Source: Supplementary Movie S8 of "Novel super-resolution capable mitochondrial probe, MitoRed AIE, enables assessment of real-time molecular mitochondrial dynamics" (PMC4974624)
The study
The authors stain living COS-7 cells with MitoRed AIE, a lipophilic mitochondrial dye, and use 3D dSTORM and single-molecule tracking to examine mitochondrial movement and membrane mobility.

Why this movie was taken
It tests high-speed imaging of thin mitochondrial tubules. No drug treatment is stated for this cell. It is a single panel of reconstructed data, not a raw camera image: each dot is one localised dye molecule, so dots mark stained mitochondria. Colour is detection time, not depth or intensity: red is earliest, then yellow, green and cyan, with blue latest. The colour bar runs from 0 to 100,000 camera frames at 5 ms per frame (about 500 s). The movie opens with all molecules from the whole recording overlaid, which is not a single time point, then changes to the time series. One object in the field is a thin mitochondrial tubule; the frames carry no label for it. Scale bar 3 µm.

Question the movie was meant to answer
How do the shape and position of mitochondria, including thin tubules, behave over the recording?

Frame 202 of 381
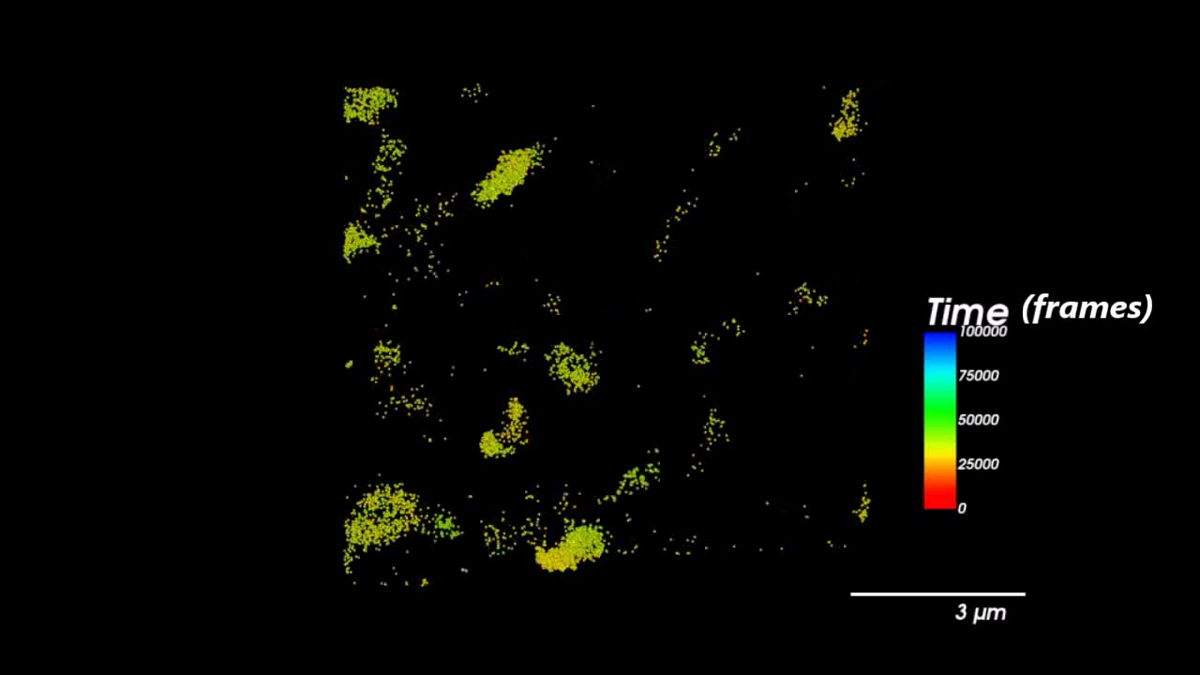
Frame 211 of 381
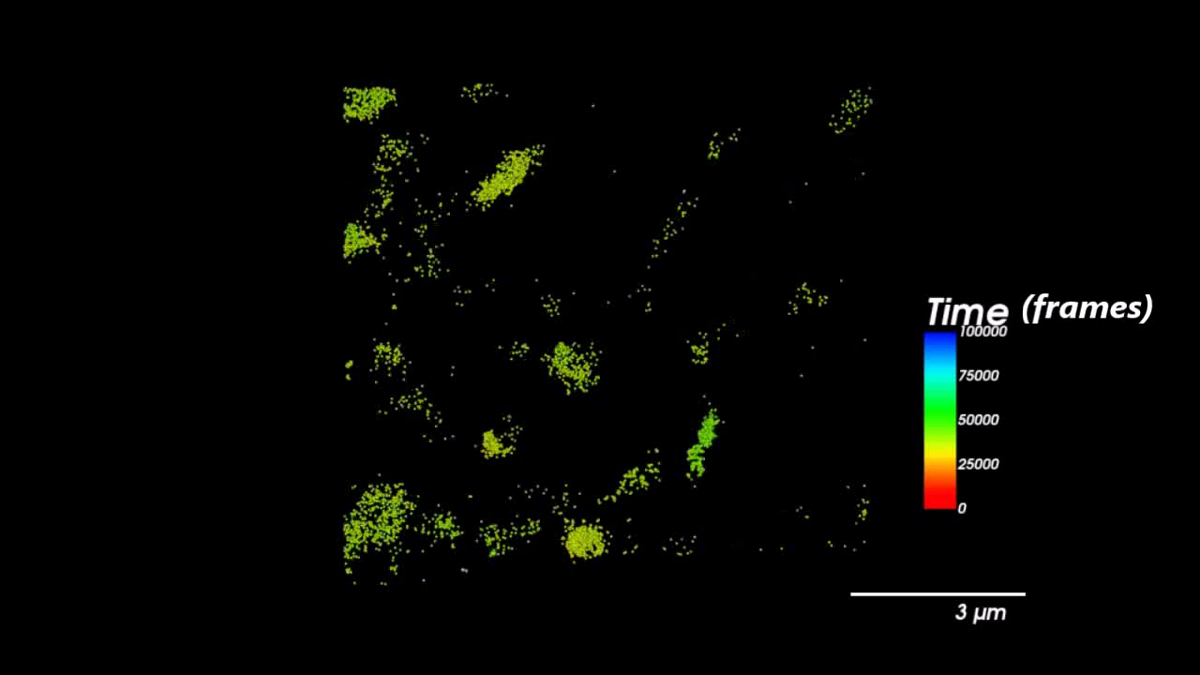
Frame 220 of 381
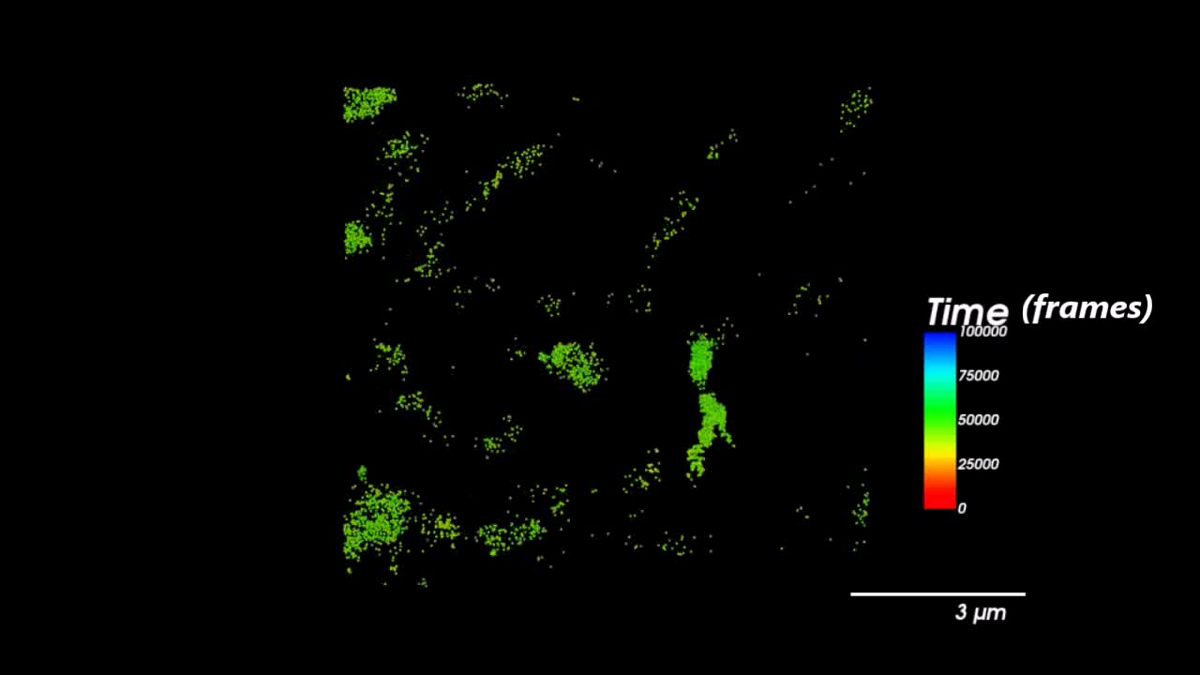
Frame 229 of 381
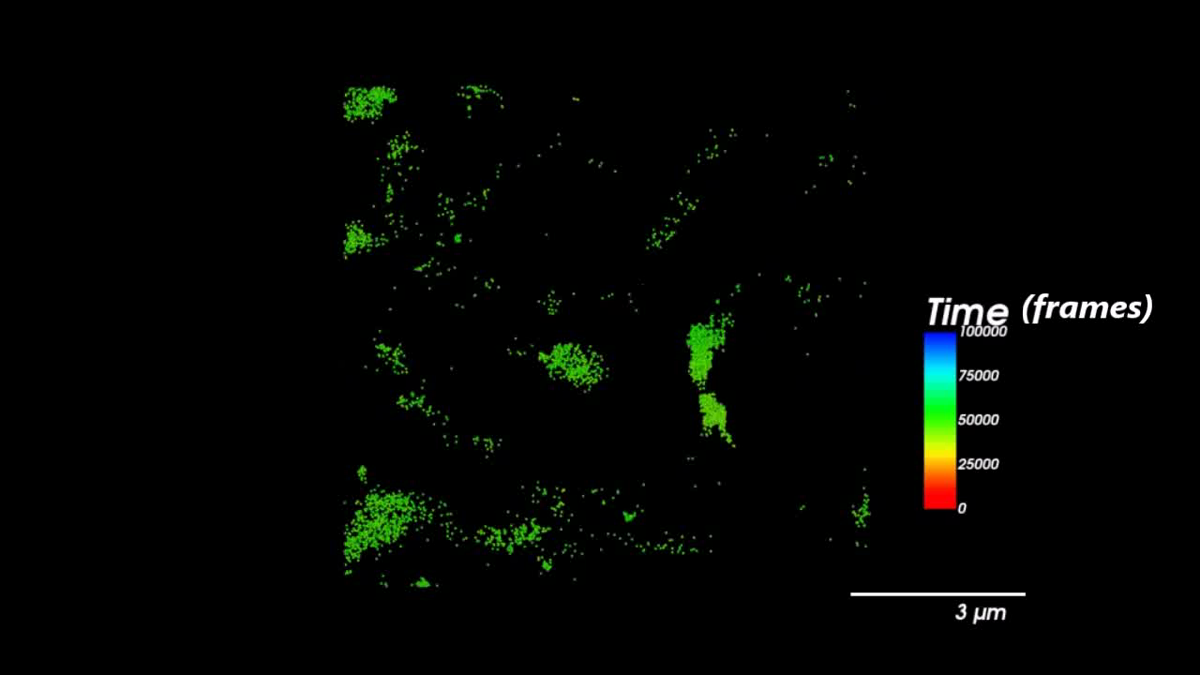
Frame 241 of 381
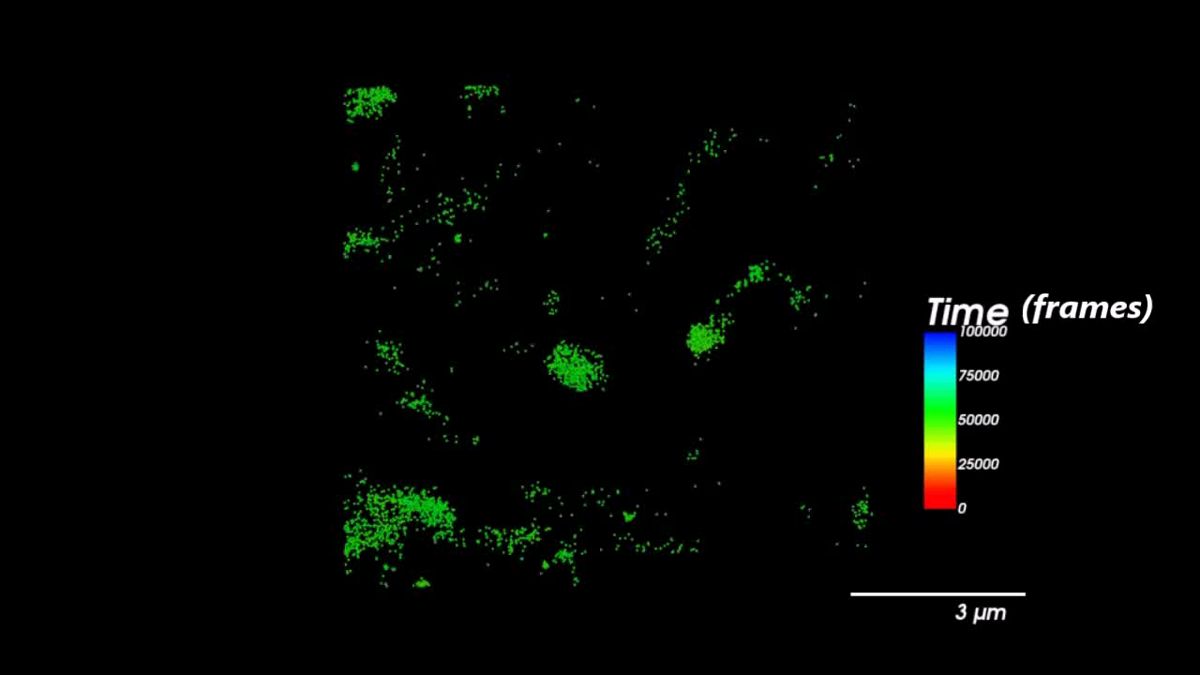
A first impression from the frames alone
One organelle may tour the field in runs and stops, visiting at least six sites in sequence. Seen: dense detections end at one site about when they begin at the next, in spatial order: lower body, streak, rod, upper body, arc, upper-right streak and body. Dense bodies alternate with sparse streaks, as expected if slow dwell gives many detections and fast runs give few. Old sites expire without refreshing. Inference: a single saltatory traveller driven by motors crossed several micrometres in about 200 s, with reversals and turns. Gaps of about 0.7-1 µm between sites leave identity unproven, and separate organelles or dye bursts remain possible.

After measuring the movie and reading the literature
One mitochondrion tours the field, already plotted
In one cell, one stained body, probably a mitochondrion, seems to enter from the right, stop several times and move to the upper-right corner, and the source paper already plots this route as a single track coloured by speed.

Depth, brightness and motor dependence, the tests that would settle identity and cause, cannot be run on this display. What follows rests on one event in one cell.

The movie shows single dye molecules in mitochondria of a living COS-7 cell. The first reader suspected that a series of bright patches is one organelle travelling in runs and stops. The order is real, and the paper has already drawn the route.

Each displayed frame is a sliding window, so expiry of old dots proves nothing. I read each dot's own time from its colour. Seven sites along the path peak in path order, 6 of 6 successive pairs, while 7 of 7 stationary regions stay lit throughout. The sites were chosen after seeing the event, so this is description, not a significance test. From about 180 to 290 s each site falls to near background as the next fills. A tracker finds pauses of about 35-40 s at the lower body, rod and upper body, with slow creep toward the next site at the last two.

Several measurements weaken the single-traveller reading. Streak and arc hold few dots. Between 292 and 307 s there are only 3-13 dots near the tracked point. Some sites held sparse dots before, and the lower body and rod light up again at about 340-360 s, during a field-wide burst. The last body is smaller, partly because the field ends there. I put identity at about 90% to the upper body and 70-75% to the upper-right corner. Motors and microtubules are inference only.

Figure 5B of the source paper plots this route as one track coloured by speed, with slow stops, fast runs and a 660 nm/s maximum; Fig. 5A shows the same patches in time order. The text does not discuss the stops. Run-and-pause transport of mitochondria is ordinary, with similar speeds in axons (PMC6579510). What remains new is small: dwell times, and a question about shape.

The paper calls the object a thin tubule and shows the first leg as a thread about 5 um long. The right part of that thread has no lasting structure: 0 new dots per 1,000 frames before, 37 during passage and 0.17 after. The thread is therefore at least partly a trail. A compact body during the fast run is not shown, because dots span about 2 um within 2.5 s there; timing error or real stretching could each explain this. No independent repeat was seen in five other movies.

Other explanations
(1) Separate organelles appearing in turn: about 10% up to the upper body, 25-30% for the last hop. For: gaps, sparse hand-offs, smaller last body. Against: 6 of 6 ordered pairs, emptying of each site, creep toward the next.
(2) Dye or laser bursts at fixed sites: about 3%. For: global burst at 70-72k, rate fall near 38k, earlier sparse dots on sites. Against: 0 of 7 stationary controls show the sequence.
(3) Sliding-window artefact: under 3%. It explains expiry, but not the order of each dot's own time.
(4) An elongated or tubular body, at least on the first fast leg: about 50-60% there, under 10% at the stops. For: at 120-125 s, in a clean band with 0 background dots, new dots cover 0.43-2.55 um from the right edge (10-90%) within 2.5 s, IQR 1.3-1.4 um. Against: timing error of 0.4-3 s at about 0.6 um/s alone could smear a short body by 0.2-2 um.

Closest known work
PMC4974624 (source; opened): same event, tracked and speed-coded in Fig. 5B. Left as new: only dwell times and the question of the object's shape.
PMC6579510 (opened): single mitochondria tracked in zebrafish axons, runs and pauses, fast state about 0.6-0.8 um/s. Differs in cell type and in shorter pauses (decay constants 2-3 s).
PMC7478960 (opened): KIF5B-driven dynamic tubulation in Cos-7 cells, tubules 80-350 nm wide extending from mitochondria. Similar width; here no dots remain along the path once the body has moved on.
PMC8319186, PMC10011603 (listing only, not opened): TRAK adaptors and opposing motors on mitochondria.
PMC3435176 was not available.

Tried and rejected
Display expiry as cause: rejected with each dot's own time. Global blinking as cause of the order: rejected by 7 of 7 stationary controls. Compact body on the fast leg: tested and not supported; length there is unresolved or elongated, so my earlier wording is withdrawn. Exclusive visits throughout: fails after about 340 s. Brightness, z and motor dependence: not testable.

